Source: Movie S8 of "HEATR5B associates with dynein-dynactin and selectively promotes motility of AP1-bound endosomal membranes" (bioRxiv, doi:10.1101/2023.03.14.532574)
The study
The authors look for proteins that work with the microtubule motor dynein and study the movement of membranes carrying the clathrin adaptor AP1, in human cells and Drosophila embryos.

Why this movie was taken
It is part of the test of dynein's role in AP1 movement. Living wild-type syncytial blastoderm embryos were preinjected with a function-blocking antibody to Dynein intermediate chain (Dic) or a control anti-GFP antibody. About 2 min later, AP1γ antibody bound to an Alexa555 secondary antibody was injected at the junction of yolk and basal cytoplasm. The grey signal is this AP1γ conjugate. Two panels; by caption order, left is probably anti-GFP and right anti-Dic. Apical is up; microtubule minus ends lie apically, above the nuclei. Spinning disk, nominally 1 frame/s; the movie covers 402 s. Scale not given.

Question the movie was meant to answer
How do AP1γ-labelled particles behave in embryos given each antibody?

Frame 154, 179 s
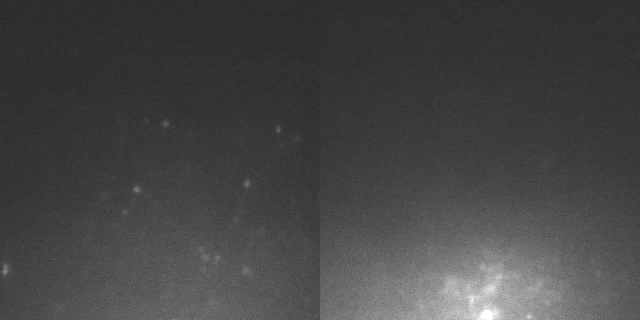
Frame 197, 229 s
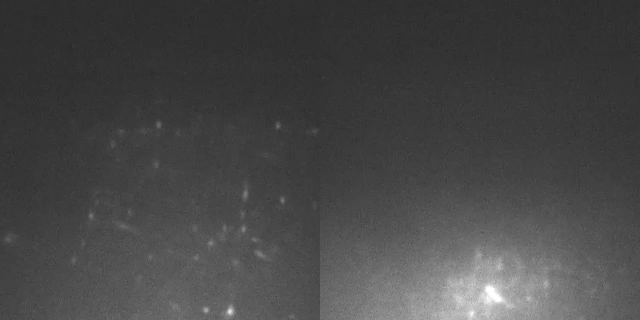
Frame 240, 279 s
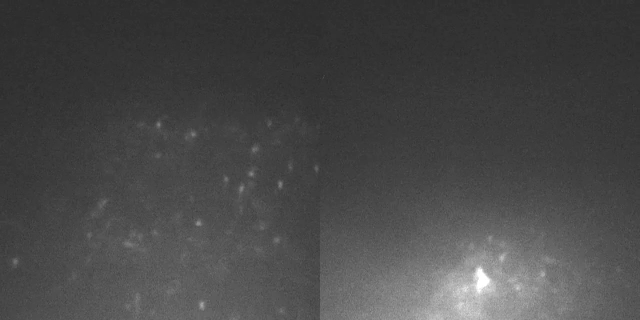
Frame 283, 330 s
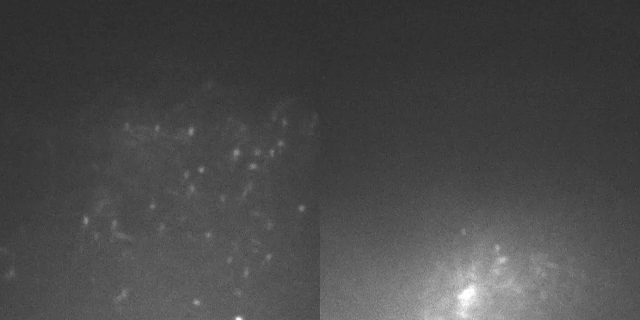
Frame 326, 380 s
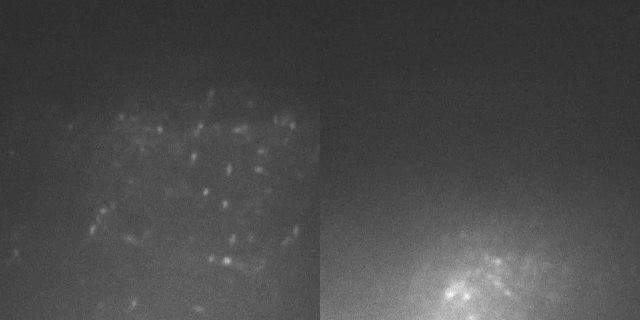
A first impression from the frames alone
One AP1γ particle, or one anchoring site, stays almost fixed at the apical level while its neighbours shuttle. From about 148-160 s to the end, nearly every sampled frame shows a particle at almost the same lateral position and depth, with only a slow basal creep of a few percent of panel depth. A second spot at the same level, about a third of the panel width away, is also occupied from about 160 s to at least 279 s. Other particles leave this level and return, so two populations may exist: anchored and shuttling. Anchoring at a Golgi element, a centrosome-associated site or the cortex of a nucleus would differ from the motor balance the notes favour. Sampled frames cannot separate one parked particle from a site that is refilled.

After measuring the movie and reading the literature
Membrane particle parks beneath nuclei for whole movie
In one fly embryo, a fluorescent AP1 membrane particle travels up to the layer thought to lie just beneath the nuclei and then stays at almost one spot for about three and a half minutes, an arrest the authors already describe in words.

What holds the particle could not be tested: this movie has no Golgi, nuclear or centrosome marker, and dynein was not blocked after parking. What follows concerns behaviour, in one embryo.

In the embryo given the control antibody, AP1 particles climb from the injection site and gather at a level about 40% down the panel. The first reader saw that one seemed fixed there. Full-rate tracking confirms it. The particle rises into view in frames 124-128, stops, and is followed without a gap from frame 129 to 345, at every tracker setting tried. It wanders by 2.4 pixels (sd) per axis, never dims to background, and creeps basally by about 2% of the panel. That is one parked particle, not a refilled site. A second particle shuttles until frame 179, glides 14 pixels in three frames, then stays put to about frame 287.

The time axis needs correction. The first 110 frames are title stills. Movie S6, with the same number of stills and 252 live frames for a stated 252 s, shows nearly the same speeds per frame, so the stay is probably about 217 s.

Stillness is commoner at this level than deeper: median spread 2.4 against 4.7 pixels (16 and 54 tracks), in the same direction in 18 of 18 settings. It is not exclusive: of five parks longer than 60 frames, three were at this level and two deeper. The Golgi-marker movie repeats the depth bias; the S6 control is equivocal.

Are these two populations? Of 12 tracks that were static at the level, three moved first, two moved afterwards and seven showed no movement, one of them the particle whose arrival is visible by eye. I favour a state that particles enter and leave, at about 60%; a standing anchored group is not excluded.

Golgi docking was tested in the marker movie. Static particles lay nearer Golgi under weak channel correction but not under stronger correction, so this neither supports nor excludes docking.

The paper already states that AP1 particles often pause or arrest just beneath the nuclei, shows holding in kymographs, and scores about 63% of trajectory time in these control embryos as stationary. It reports Golgi engagement nearby. I found no dwell times or depth-resolved stationary fraction in the parts read. Anchoring by dynein after transport has been reported for mRNA, as cited in PMC5125753. The observation is real but ordinary; only the length of one stay and the depth comparison are additions.

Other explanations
1. Site refilled by successive particles: under 5%; no gap, jump or intensity dip in 217 frames.
2. Camera or dust artefact: excluded; absent before frame 127, arrives by moving, sways, creeps.
3. Global drift: cannot create stillness; A's 10-frame displacements correlate weakly and inconsistently with other tracks (r about -0.4 to 0.6). Slow local flow as the source of the creep is not excluded.
4. Separate anchored population: about 30%; 6 of 12 static tracks show no switch, but 5 of 12 do, and rms values spread continuously, 1.1-5.5 px.
5. Arrest is general, not specific to this level: partly true; 2 of 5 long parks at standard settings are deeper.
6. Golgi docking: about 25%; test inconclusive, untestable in S8.
7. Centrosome anchor: about 5%; centrosomes lie apical to the nuclei (established knowledge), spots presumed below.
8. Antibody-induced sticky aggregates: about 10%; bivalent conjugate could do this, untested.

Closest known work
Nearest: PMC10690479 (published version of the source; passages opened). Same assay and same statement that AP1 puncta arrest beneath the nuclei. Left over: one full-rate dwell of about 217 frames and a depth-resolved comparison in one embryo.
PMC5125753 (passages opened): bcd mRNA is carried by dynein and anchored at the oocyte anterior; it cites Delanoue & Davis 2005 (not opened), dynein anchoring mRNA after apical transport in the blastoderm embryo. Same: arrest after dynein transport. Differs: mRNA, different sites, not AP1 membranes.
PMC5511145 (passages opened): blastoderm mitochondria move apico-basally on microtubules and are restricted laterally. Same: small lateral wandering; differs: organelle, no parking at one depth in the passages read.
PMC9849145 (search listing only): golgins capture vesicles; bears only on docking.

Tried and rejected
Refilled site, camera artefact and global drift. Splice or replacement at spot B near frame 181: rejected, continuous glide. Raw Golgi overlap in S10 (98% in every class): channel bleed or display colour, discarded; corrected segment test (38% against 20%) withdrawn as support after it failed at higher correction. Exclusive parking at the apical level: rejected. Flattened mean images do not show nuclei clearly enough to place spot A.

